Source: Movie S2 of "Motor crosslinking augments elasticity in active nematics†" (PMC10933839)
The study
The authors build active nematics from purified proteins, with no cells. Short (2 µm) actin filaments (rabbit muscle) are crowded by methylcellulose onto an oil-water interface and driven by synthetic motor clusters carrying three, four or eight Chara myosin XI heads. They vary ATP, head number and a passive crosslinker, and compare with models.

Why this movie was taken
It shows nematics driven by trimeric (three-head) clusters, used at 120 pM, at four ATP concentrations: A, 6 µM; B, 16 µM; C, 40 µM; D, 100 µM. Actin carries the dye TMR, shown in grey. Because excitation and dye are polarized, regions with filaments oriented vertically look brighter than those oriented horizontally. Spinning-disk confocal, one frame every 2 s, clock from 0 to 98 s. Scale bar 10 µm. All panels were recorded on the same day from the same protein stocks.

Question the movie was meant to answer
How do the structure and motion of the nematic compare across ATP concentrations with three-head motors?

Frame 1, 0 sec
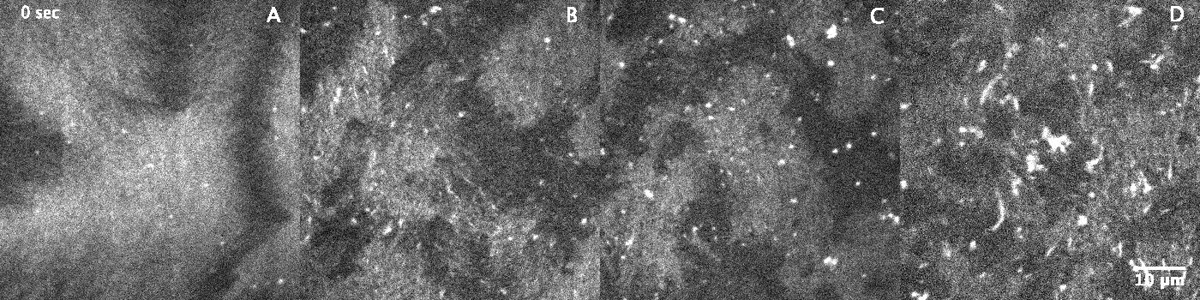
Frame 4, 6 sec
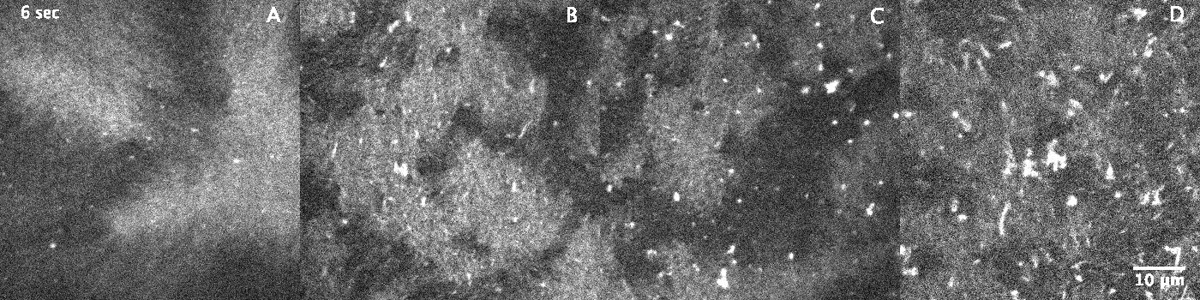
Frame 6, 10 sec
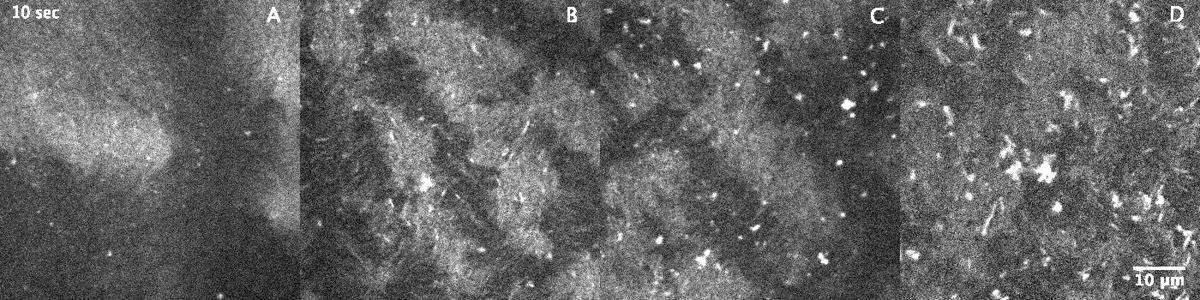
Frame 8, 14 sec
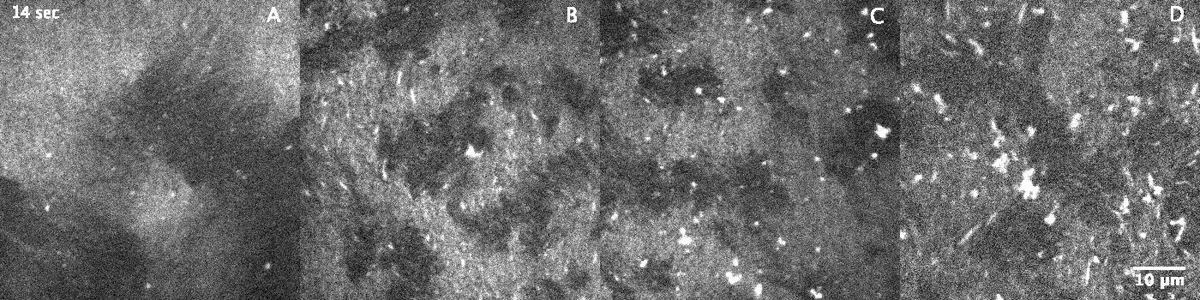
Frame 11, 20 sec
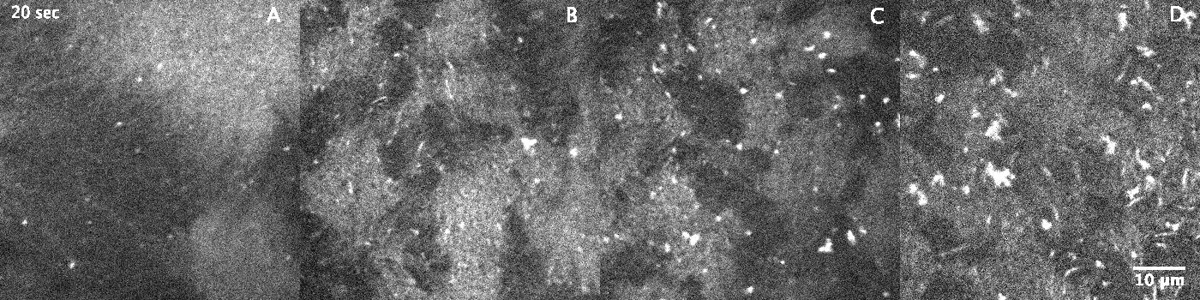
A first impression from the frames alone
Fast flow with scarce ATP and only three heads, much faster than with four heads. Frames: specks move at about 2 µm/s typically and reach 4–6 µm/s around 50–62 s, so flow is as fast as at 16 and 40 µM despite several-fold less ATP. The four-head movie of the same series, as noted, moves at only about 0.5 µm/s at this ATP. Established: a head without ATP stays bound in rigor. Inference: one extra head may move a cluster from driving to braking at low ATP, so the best head number could depend on ATP. Sliding added up over broad domains could also raise speeds.

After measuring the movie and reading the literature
Three-head motors outpace four-head at scarce ATP
When fuel is scarce, one actin layer driven by three-head myosin clusters flows about five times faster than one driven by four-head clusters; the authors already plot this, and their replicate with half the clusters, at slightly more ATP, shows no difference.

The contrast is real in this pair of movies, but it is one sample of each kind. At 6 µM ATP the three-head layer flows about five times faster than the four-head layer: 1.30 against 0.24 µm/s by optical flow, faster in 47 of 49 frame pairs. Strictly tracked specks give 2.5 against 0.39 µm/s and agree in 29 of 30 comparable pairs. My first, looser speck tracking failed a test on unrelated frames and is withdrawn. The flow values reproduce the authors' ~1.25 and ~0.3, so the labels fit.

The burst is real for one speck: 3.5 to 5.9 µm/s in five successive steps from 50 to 60 s. The next step, 60 to 62 s, could hide a skipped frame. Speeds at 16 and 40 µM could not be tracked reliably here; that comparison rests on the paper's figure. The gap also narrows, from about nine-fold in the first 14 s to about two-fold in the last.

The paper already plots this in Fig. 3E and S10 and draws the general conclusion: the ATP giving fastest flow rises with head number. Its explanation is a contest between sliding, which rises with ATP, and crosslinking, which stiffens the layer and falls with ATP. A rigor brake from the extra head was not tested, and the authors say sliding and crosslinking cannot be separated in these samples.

Three results speak against a simple rule. First, with half the clusters (60 pM), three and four heads move alike at 10 µM ATP; the gap appears in 2 of 3 published low-ATP comparisons, one of them at unmatched ATP. Second, the authors normalise their sliding curves for each head number. My re-run of their scheme matches their four-head values, yet makes three heads slide filament pairs more slowly at 6 µM in absolute units. So the model places the peak but, on this reading, does not give the size of the gap. That run uses my code, not theirs. Third, the four-head layer has the longer vortex length, so summed sliding over broad domains predicts the opposite order.

Seen: the speed difference and its narrowing. Inferred: the peak-shift account. Untested: braking, cluster-number dependence and preparation effects. Observation confirmed, already in the source paper, mechanism partly supported. Same-day three- and four-head samples at matched ATP and several cluster concentrations would settle the rest.

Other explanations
1. Sample or preparation difference, about 0.3 as main cause of the size. For: n = 1 movie each; S1 and S2 are separate series, and each caption's same-day, same-stock statement does not say the two share a day; no gap at 60 pM; three heads at 6 µM vary between 1.25 and ~2.1. Against: the second 120 pM set points the same way.

2. Rigor brake by the extra head (the reader's idea), about 0.25. For: nucleotide-free heads stay bound (built into the authors' model). Against: untested; the authors' stepping scheme, as I re-ran it, gives no such brake on two-filament sliding.

3. Layers not at steady state, a contributor, about 0.25. For: the ratio falls from ~9 to ~2 in 98 s and reverses in 2 of 49 pairs. Against: the authors' four-head trace looks nearly flat.

4. Summed sliding over broad domains, about 0.1 as cause of the difference. For: flow exceeds the simulated single-filament speed near 6 µM (~0.3 µm/s). Against: four heads have the longer length scale (~13 against ~8 µm), which alone predicts the reverse.

5. Wrong labels, about 0.03: optical flow matches the plotted 6 µM values in both movies.

6. Drift or tracking artefact as the whole effect, below 0.03: strict tracking, grid correlation and optical flow agree, and mean drift is small (that average includes false matches).

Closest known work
PMC10933839 (source, opened): same data, same plotted contrast, same conclusion that the best ATP depends on head number; explained by crosslinking and elasticity, not a rigor brake.

PMC10491317 (its preprint, passages opened): same claim. Nearest paper opened outside the source; it leaves nothing new in the observation.

What is left beyond both: the within-movie narrowing, and the mismatch between the size of the gap and the model in absolute units (mine, one re-run).

Not opened, abstracts only: PMC4995457 (ATP sets the number of myosin heads in gliding, no nematic), PMC4014986 (coupling myosin 5c dimers makes them processive), PMC11268426 (bundle extension can hide different microscopic sliding).

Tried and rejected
Loose speck tracking failed a null test and was replaced by strict thresholds. Loose grid correlation gave ~3 µm/s in three-head panels B and C; rejected by its null. Optical flow saturates on unrelated frames (panel B: 1.05 null against 0.81 real), so panel-B values were not used. The first model run was repeated with a single-filament check. My earlier doubt about the whole 50-62 s burst was narrowed to the 60-62 s step after following one speck. Searches for another three- against four-head nematic comparison found only the source and preprint.

